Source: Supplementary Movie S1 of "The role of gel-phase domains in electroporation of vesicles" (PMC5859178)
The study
The authors make giant unilamellar vesicles (GUVs, cell-sized artificial lipid membranes, no living cells) from a fluid-phase lipid (DPhPC), a gel-phase lipid (DPPC) or mixtures of both, expose them to electric pulses of increasing strength, and compare how the vesicles respond.

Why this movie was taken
It is the example of a pure fluid-phase (DPhPC) GUV, here receiving its third 500 µs pulse at 97 V/mm between two electrodes, after earlier pulses about 5 min apart. Single bright-field panel, following a title card. The GUV holds 200 mM sucrose and sits in 200 mM glucose; the refractive index mismatch makes it visible, so its contrast reports on the solutions inside and outside. The authors say the bright spots on its surface are possibly small vesicles present before any pulse. Observation period 208 s, sped up 5.4 times, recorded at about 10 to 25 frames per second; no clock is printed, and the moment of the pulse and field direction are not marked. Scale bar 20 µm.

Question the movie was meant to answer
Do the size, shape and contrast of a fluid-phase GUV change after a single pulse, and if so, over what time?

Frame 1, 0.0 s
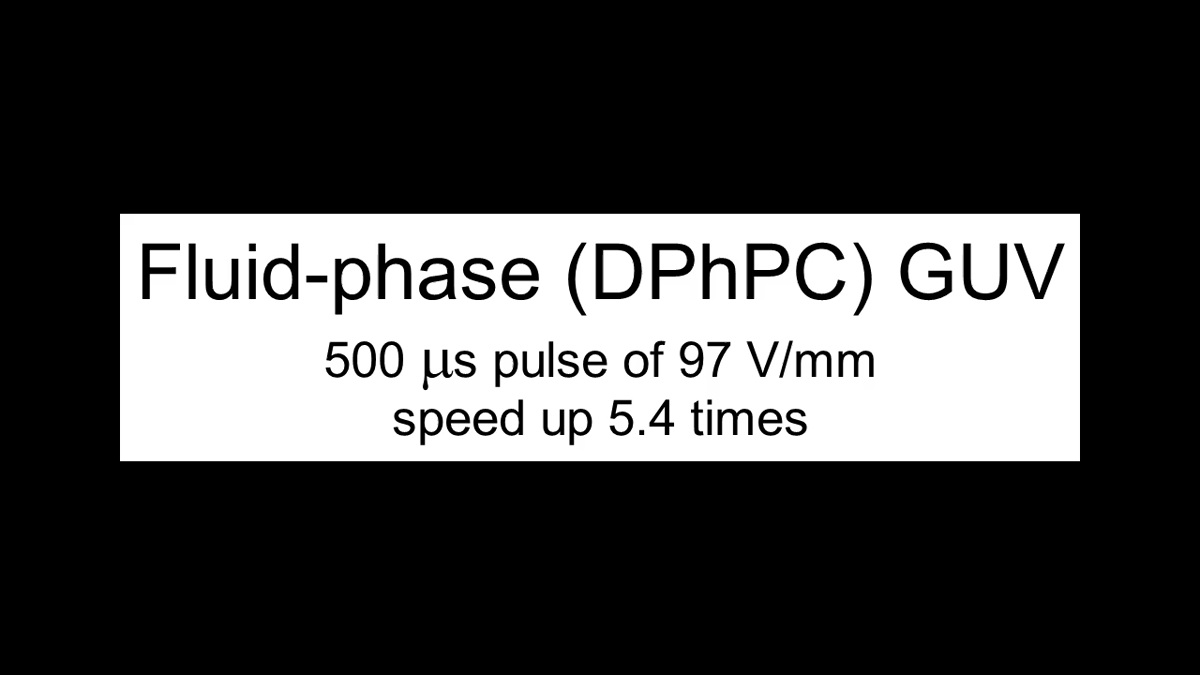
The system is a giant unilamellar vesicle: one closed bilayer of DPhPC, whose methyl-branched chains keep the membrane fluid at room temperature, enclosing sucrose in a glucose bath. It has no cytoskeleton, proteins or metabolism, so any response must come from lipids, water, solutes and membrane tension. Normally the bilayer passes water slowly and sugars hardly at all, and the equal 200 mM concentrations keep its volume osmotically balanced.

The 500 µs, 97 V/mm pulse named on the card charges the membrane like a capacitor, most strongly at the two poles facing the electrodes. At full charging a vesicle of 10 µm radius would reach about 1.5 V there, although poorly conducting sugar solutions slow charging. In other bilayers roughly 1 V opens pores. Fluid lipids can flow to reseal them, often within milliseconds to seconds, but lipid may be lost, shrinking the vesicle, and sugars may exchange, fading its contrast. The test is whether size, shape and contrast change, and how fast.

This frame holds only the title card, so the vesicle's present state cannot be judged. It has already received two pulses, so its starting size and contents may not be pristine.

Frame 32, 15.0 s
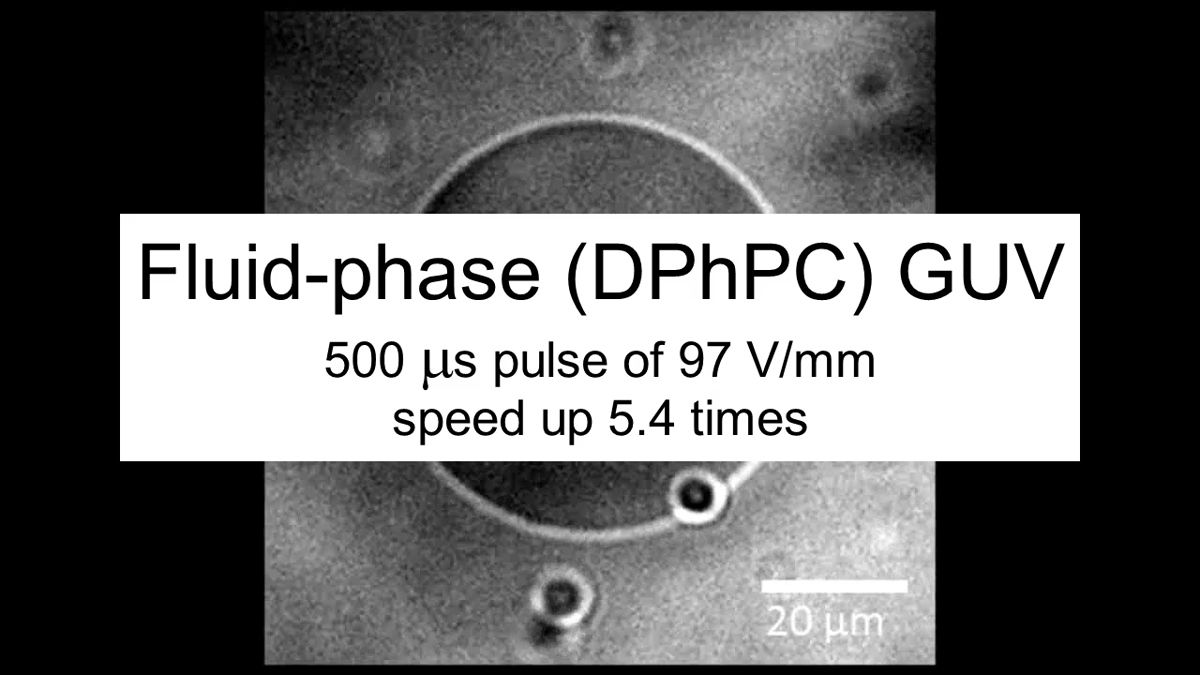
The vesicle appears intact and still holds its sucrose: its visible arcs follow a smooth circle, and its interior stays darker than the glucose bath. A membrane left leaky by the two earlier pulses would have let the sugars mix and erase that difference, so any pores probably resealed, though partial exchange cannot be excluded. The round outline suggests little excess membrane at optical scale.

The scale bar gives a diameter near 58 µm, so my 10 µm radius example was too small: at about 29 µm, a fully charged pole would reach roughly 4 V. The bilayer would probably porate before that, although a larger vesicle also charges more slowly and 500 µs may not be enough.

A small round body, possibly a vesicle, sits at the lower rim and another lies free below; one image cannot show whether the first is attached. The card hides the middle and the pulse time is unmarked, so this is only a provisional baseline, with no response yet shown.

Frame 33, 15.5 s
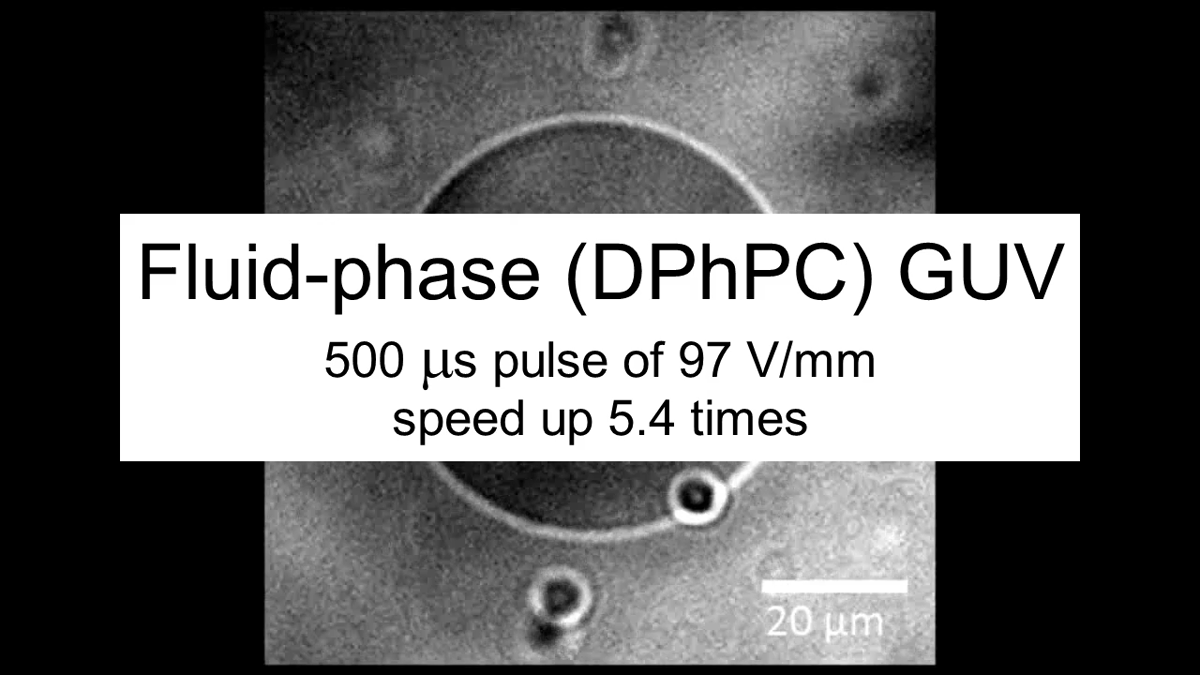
The vesicle did not visibly change over this short interval: its exposed arcs keep the same curvature and position, and its interior remains darker than the bath. The bilayer is therefore still holding most of its sucrose behind a closed barrier. Small sugars could diffuse across a vesicle this size in roughly a second if nothing stopped them, so steady contrast argues against a large open breach, though a few nanometre-scale pores could leak too slowly to show here.

The small body at the lower rim keeps its place, but so does the free one below. A body several micrometres wide diffuses only a fraction of a micrometre in this time, so this does not show that the first is attached.

Nothing here marks the pulse. A brief deformation could relax between frames, and the card still hides the middle, so I treat this as a stable baseline rather than evidence of resistance to the field.

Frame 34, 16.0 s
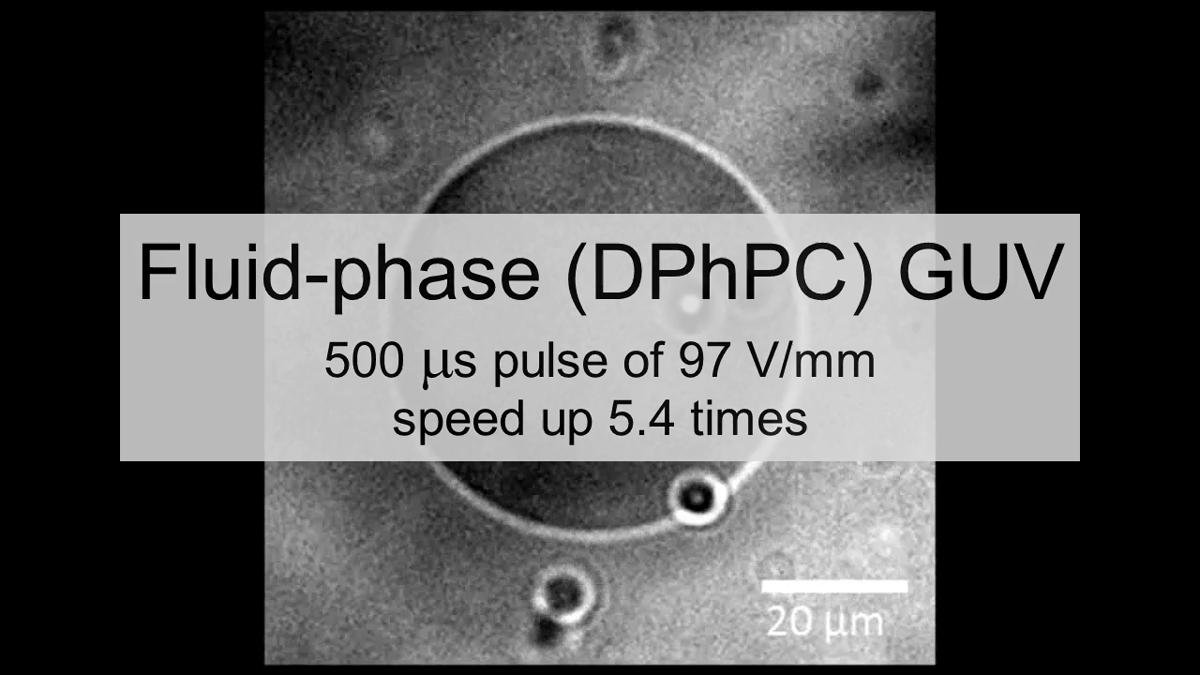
The vesicle did not visibly change, but the fading card now lets its whole outline be followed, which strengthens the baseline. The DPhPC bilayer closes a nearly perfect circle, about 58 µm across in both directions, with no gap wide enough to see and no elongation along any axis. That is the shape expected of a fluid membrane that has relaxed under tension around an osmotically balanced volume. The interior stays darker than the bath where uncovered, so sucrose is still being retained.

A small bright spot and a fainter ring beside it appear within the outline. They probably belong to the small vesicles the authors describe on the surface, though in projection they could lie above, below or inside the GUV. They may hold spare lipid, but nothing here shows exchange with the main membrane.

The body at the lower rim stays put, while the free one shifts by less than a micrometre, too little to tell attachment from slow diffusion. No pulse response is visible yet.

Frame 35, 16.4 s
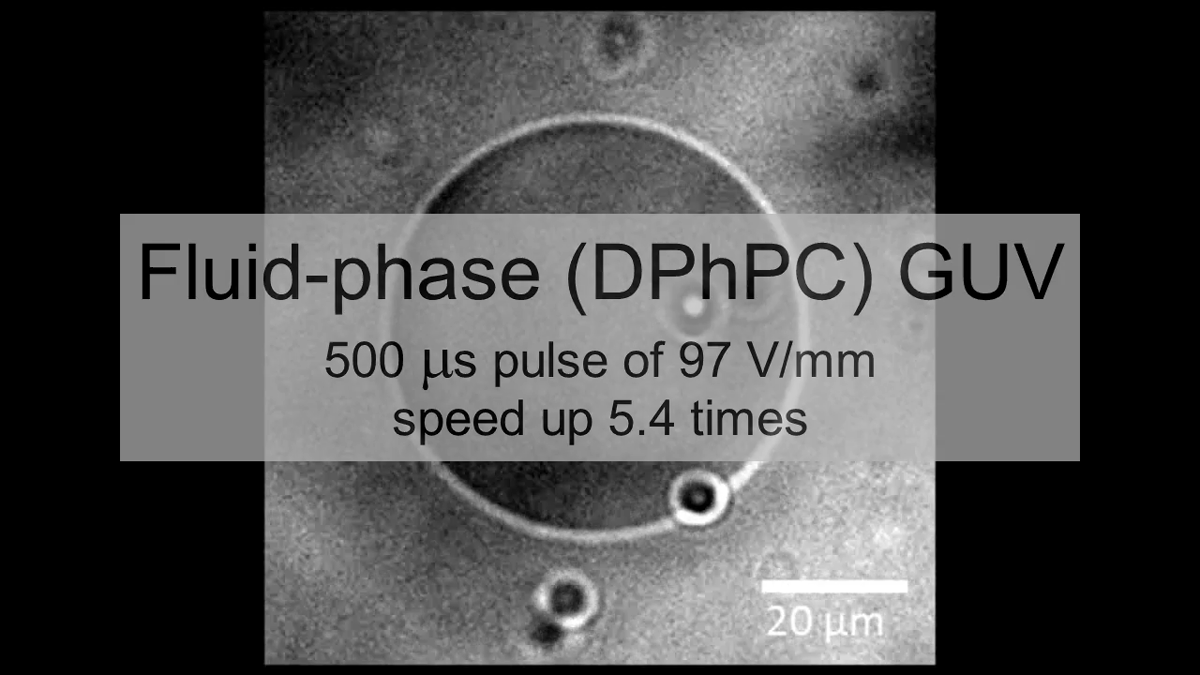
The vesicle did not visibly change. Its DPhPC bilayer keeps the same circular outline and diameter, and as the card thins, the covered middle of the interior also looks darker than the bath, right up to the membrane on both sides. Sucrose retention can therefore now be judged around nearly the whole vesicle, with no pale zone spreading inward from the rim as a large local leak might produce. Slow leakage through nanometre-scale pores would still escape notice over such a short interval.

The free body below moves by a little under a micrometre, while the body at the rim and the bright spot within the outline move less. This weakly favours attachment of the rim body to the membrane, but thermal motion or slight flow could give the same difference. Even if attached, it could still slide along a fluid bilayer.

No response to the pulse is visible, and its timing remains unknown.

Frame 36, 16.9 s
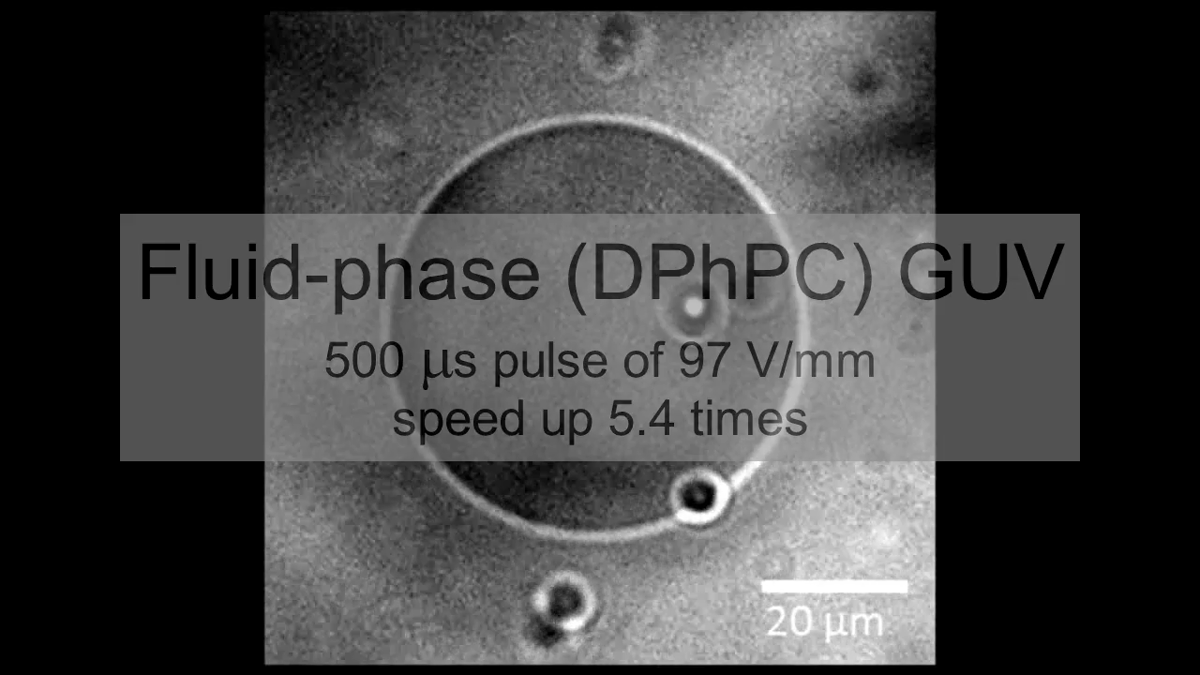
The vesicle did not visibly change: the DPhPC bilayer keeps its circular outline and its diameter near 58 µm, and the sucrose-filled interior stays darker than the glucose bath wherever the fading card lets it be compared. Membrane area and enclosed volume therefore look steady over this half second. The interior is not evenly dark, being deeper near parts of the rim. The bath is uneven too, so this probably reflects illumination and optics rather than a sugar gradient, which diffusion would level within seconds. Any later fading should be judged at the same place over time.

The free body below the vesicle again shifts by about half a micrometre while the rim body holds still against the membrane. That adds slightly to the case for attachment, without settling it.

No pulse response is visible, so this still serves as baseline, although a pulse whose effects relaxed between frames cannot be excluded.

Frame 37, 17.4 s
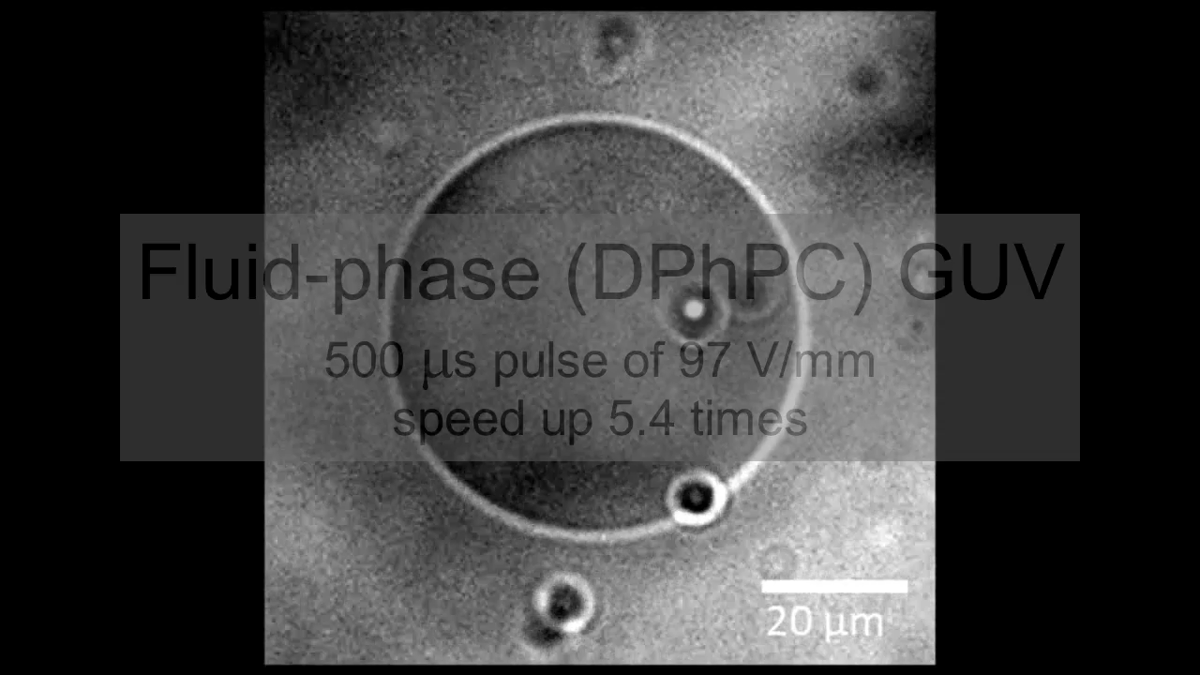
The vesicle did not visibly change. The DPhPC bilayer keeps its circular outline and its diameter near 58 µm, and the interior stays darker than the bath right up to the membrane on the side the fading card now uncovers. The apparent darkening across the middle comes from the card thinning, so it should not be read as sucrose becoming more concentrated.

The body at the lower rim shifts by roughly half a micrometre, about as much as or slightly more than the free one below. This weakens my earlier argument that its stillness favoured attachment. Its small step runs roughly along the membrane, which would fit a vesicle tethered to a fluid bilayer and sliding with its lipids, but one step of this size could equally be free Brownian motion.

Neither shape nor contrast shows a pulse response, so either the pulse has not come or its effects are too brief or small to see.

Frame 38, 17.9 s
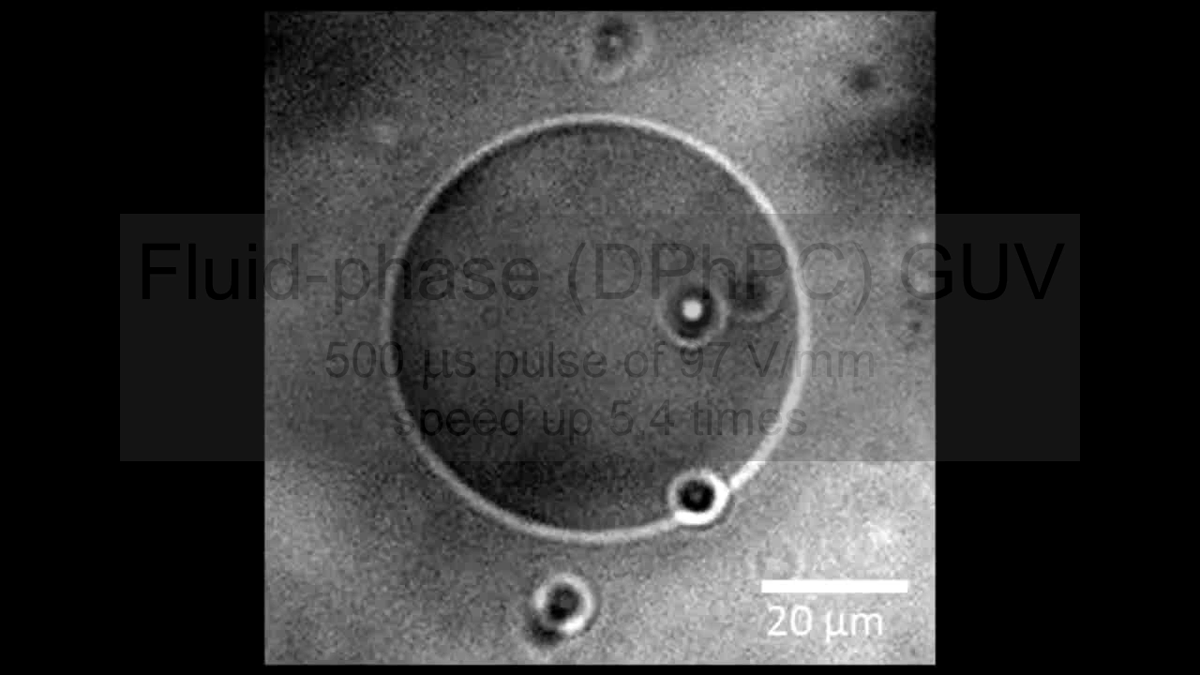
The vesicle did not visibly change. The DPhPC bilayer follows the same smooth circle, about 58 µm across, and the flank now emerging from under the card lies where it did before, with no bulge, flattening or visible undulation. Membrane area and enclosed volume therefore appear steady, and the bilayer is probably taut enough to keep thermal ripples below optical resolution. The sucrose-filled interior still meets the paler glucose bath abruptly at this flank, so no large leak is evident there. The deeper tone across the middle again comes from the fading card.

The rim body, the free body below and the bright spot within the outline each move only a few tenths of a micrometre or less, which does not settle which are attached. They also show no common jump, as a strong field-driven flow might cause.

No pulse response is visible, though one that relaxed between frames would be missed.

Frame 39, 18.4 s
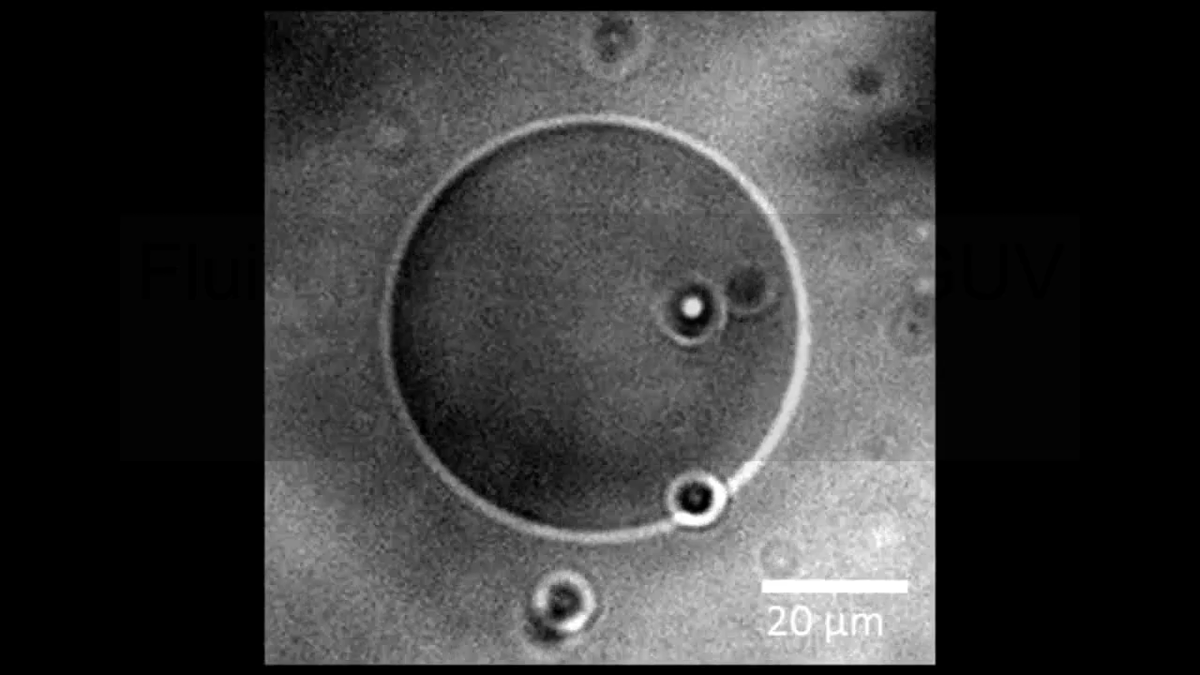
The vesicle did not visibly change, and with the title card almost gone it can now be judged nearly whole. The DPhPC bilayer closes a continuous circle, still close to 58 µm across, and the sucrose-filled interior is darker than the glucose bath all the way round. Area, volume and most of the contents therefore appear preserved, consistent with pores from the two earlier pulses having resealed. This is the best reference so far for later shrinkage or fading, although a faint remnant of the card still dims the middle.

The fainter ring beside the bright spot is now better read as a separate small body, with a dark centre about 5 µm wide and a pale edge. It is probably a small vesicle that also holds sucrose, but its depth relative to the main membrane is unknown. The bright spot moves only about half a micrometre, consistent with thermal motion.

No pulse response is visible.

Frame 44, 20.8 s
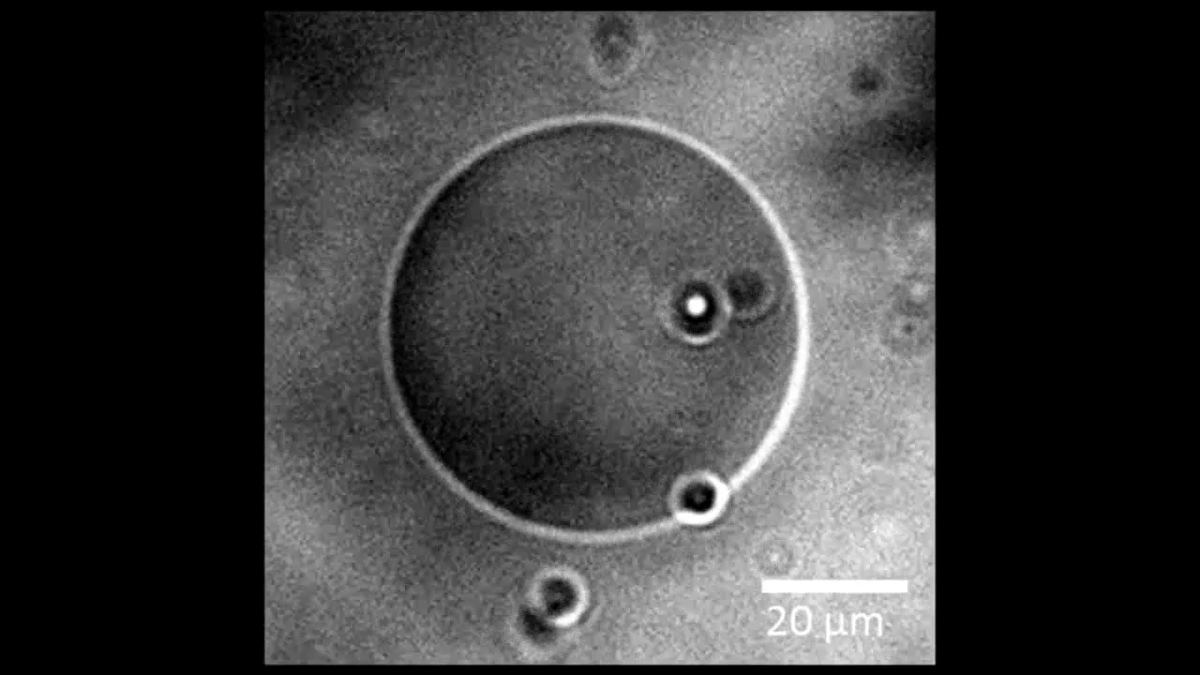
The vesicle did not visibly change, and with the title card gone this is the first unobstructed baseline. The DPhPC bilayer still closes a smooth circle about 58 µm across, and the interior remains darker than the bath just across the membrane around the whole rim. Over more than two seconds the vesicle therefore shows no measurable loss of membrane area or volume, and a wide breach is less likely, because freely mixing sugars should have begun to blur that step. Slow leakage through a few small pores could still be hidden.

The free body below is better described as a close pair: a dimmer neighbour travels with it by about 1 µm, so the two are probably stuck together. The rim body moves only about half that, the other way, and stays on the membrane. These opposed steps look thermal rather than like a shared flow, and the rim body's contact again favours attachment without proving it.

No pulse response is visible yet.

